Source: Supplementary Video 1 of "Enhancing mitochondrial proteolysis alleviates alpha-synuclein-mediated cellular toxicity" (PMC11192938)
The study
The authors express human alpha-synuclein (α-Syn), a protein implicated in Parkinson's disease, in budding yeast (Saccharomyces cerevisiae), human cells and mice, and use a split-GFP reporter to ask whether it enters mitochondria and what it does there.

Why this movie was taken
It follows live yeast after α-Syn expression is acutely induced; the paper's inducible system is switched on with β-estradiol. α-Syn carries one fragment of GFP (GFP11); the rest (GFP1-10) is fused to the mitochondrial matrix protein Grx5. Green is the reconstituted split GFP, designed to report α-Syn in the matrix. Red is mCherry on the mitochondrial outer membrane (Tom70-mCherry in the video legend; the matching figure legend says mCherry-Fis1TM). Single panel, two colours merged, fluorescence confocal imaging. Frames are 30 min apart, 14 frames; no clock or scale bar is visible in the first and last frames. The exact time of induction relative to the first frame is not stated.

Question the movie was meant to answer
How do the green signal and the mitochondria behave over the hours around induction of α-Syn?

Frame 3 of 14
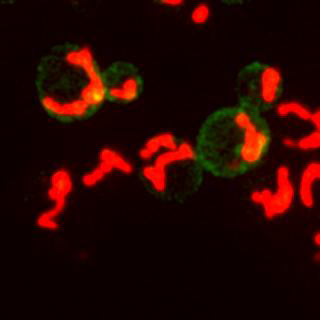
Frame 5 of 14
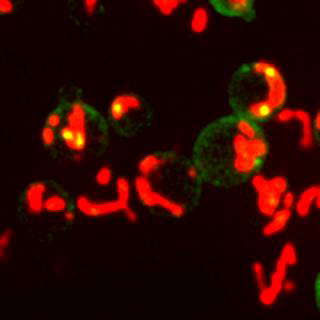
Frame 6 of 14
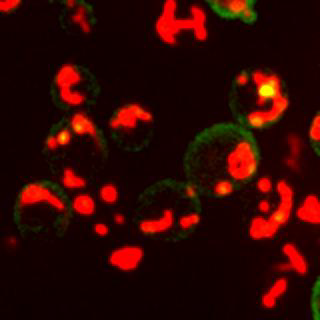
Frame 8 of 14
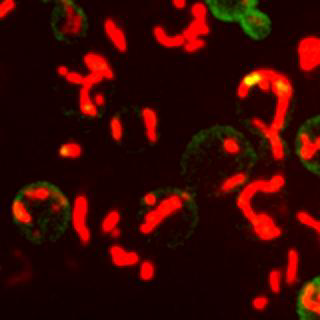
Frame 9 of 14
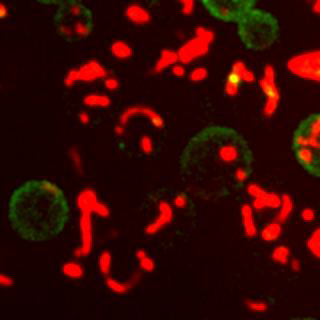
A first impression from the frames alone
Reporter foci often sit at the ends of mitochondrial tubules or short pieces. Seen: two foci lie near opposite ends of one mitochondrion in frame 5 and of one rod in frame 10. A focus caps one end of the left-hand mother's short piece in frame 8. A focus lies toward the bud end of the inherited tubule in frame 13. Some foci lie mid-tubule, so this is a tendency. Known: yeast nucleoids and ER-marked division sites are often found near mitochondrial tips. Inference: α-Syn-Grx5 may gather at a tip-associated subdomain, or division may occur beside clusters and so place them at new ends.

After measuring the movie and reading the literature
Mitochondrial α-synuclein spots show no demonstrated end preference
In one movie of yeast, 20 of 38 sightings of bright α-synuclein spots lay near a mitochondrion's end, which is not reliably more than the 16.6 expected if spots were dropped at random in the same short outlines.

The test the claim needs most, 3D position with markers of nucleoids or division, cannot be run on this 2D file. I could ask only whether, in the images, α-synuclein spots lie near mitochondrial ends more often than chance.

After induction the split-GFP reporter condenses into a few bright spots over the mitochondrial label. Some are near ends: in frame 10 two lie 0 and 2 px from the ends of one body. Other examples are weaker. Frame 5's pair lies 7 and 12 px from the ends of a 56 px curve; one focus each in frames 8, 9 and 13 lies 22 to 51 px away; and the frame 8 'cap' is on a piece so short that every position counts as terminal. Frame 10's body is nearly twice the usual width with a dim hole, and may be two pieces side by side.

Across the movie 20 of 38 sightings were terminal; 16.6 were expected from random positions in the same pieces (P=0.12). Bright spots were at expectation, 11 of 27 against 11.0. The reader's own ten positions gave 3 against 3.2.

Two results lean the other way. With every cell group weighted equally, the excess reaches P=0.02, or 0.07-0.08 if repeats of one cell are dependent; a null that ignores tubule width gives P=0.03. The group result fades at the other 11 threshold settings and depends on groups of one or two spots. The 38 sightings are only about seven groups, so a modest bias is not excluded. A synthetic 50% excess was found in 98% of runs, a 25% excess in half, and both figures assume independence.

None of three other movies shows an excess: constitutive α-synuclein 6 of 18 against 6.6, CCCP 7 of 15 against 6.1, Grx5 matrix control 69 of 134 against 65.1.

The simplest reading is geometry: in short, fragmenting mitochondria much of the area is near an end. The source shows that the spots colocalise with Hsp78, suggesting aggregates, and in the text and figures I opened it does not analyse where along the tubule they sit. Fission beside another yeast matrix aggregate is known (PMC10703421), and nucleoids reach new tips after division (PMC3654481). Whether either acts on α-synuclein is untested here: frames are 30 minutes apart and there is no marker. Nothing new is established.

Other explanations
1. A modest real end bias from fission beside aggregates (about 18%). For: the group-weighted excess at one setting; PMC10703421 measured fission biased near yeast matrix aggregates; mitochondria fragment here. Against: not robust to threshold; no excess in S2 at 5-min intervals; 30-min frames cannot show fission order. Mechanism untested.
2. Gathering at a pre-existing tip domain such as nucleoid/ERMES sites (about 6%). For: nucleoids reach new tips after division (PMC3654481). Against: no robust excess, no marker; the source reports mtDNA loss with α-Syn. Untested.
3. Projection or saturation hides a stronger bias (about 6%). Methods give 0.5 µm z steps and max projection for some figures; the movie's own projection is not stated. Frame 10 shows that overlap can blur ends.

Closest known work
Nearest, opened: PMC10703421. Yeast matrix aggregates of mitoFluc (DUMP): fission is biased close to aggregates (133 events, KS P about 1e-7), and about 89% of DUMP+ fission events occur near DUMP. Same: matrix aggregates and division in yeast. Differs: another protein, and fission sites at high time resolution rather than focus-to-end distance. Left as new: nothing established; only the untested possibility that α-Syn aggregates behave alike.
Opened: PMC3654481. ERMES marks division sites and nucleoids segregate to new tips. Differs: no α-Syn or aggregates.
Abstract only: PMC10052876, SLC25A46 puncta at tips and branch points, another protein.
No hit in the searches reported α-Syn foci at mitochondrial ends.

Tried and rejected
Not relied on, but reported: skeleton-only null P=0.03 and equal-weight group P=0.02, because both treat repeats as independent, and the second disappears at other thresholds and rests on groups of one or two foci. My first grouping (10 groups) split the same cells into single sightings and so overstated independence; a check replaces it. The S2 deficit (14/56 vs 20.8) re-counts a few foci over nine frames; spaced frames give 6/18 vs 6.6, so avoidance of ends is not claimed. Low-threshold peaks include cell-edge background. A check failed on a script error; a check stopped partway and its controls were rerun in a check.

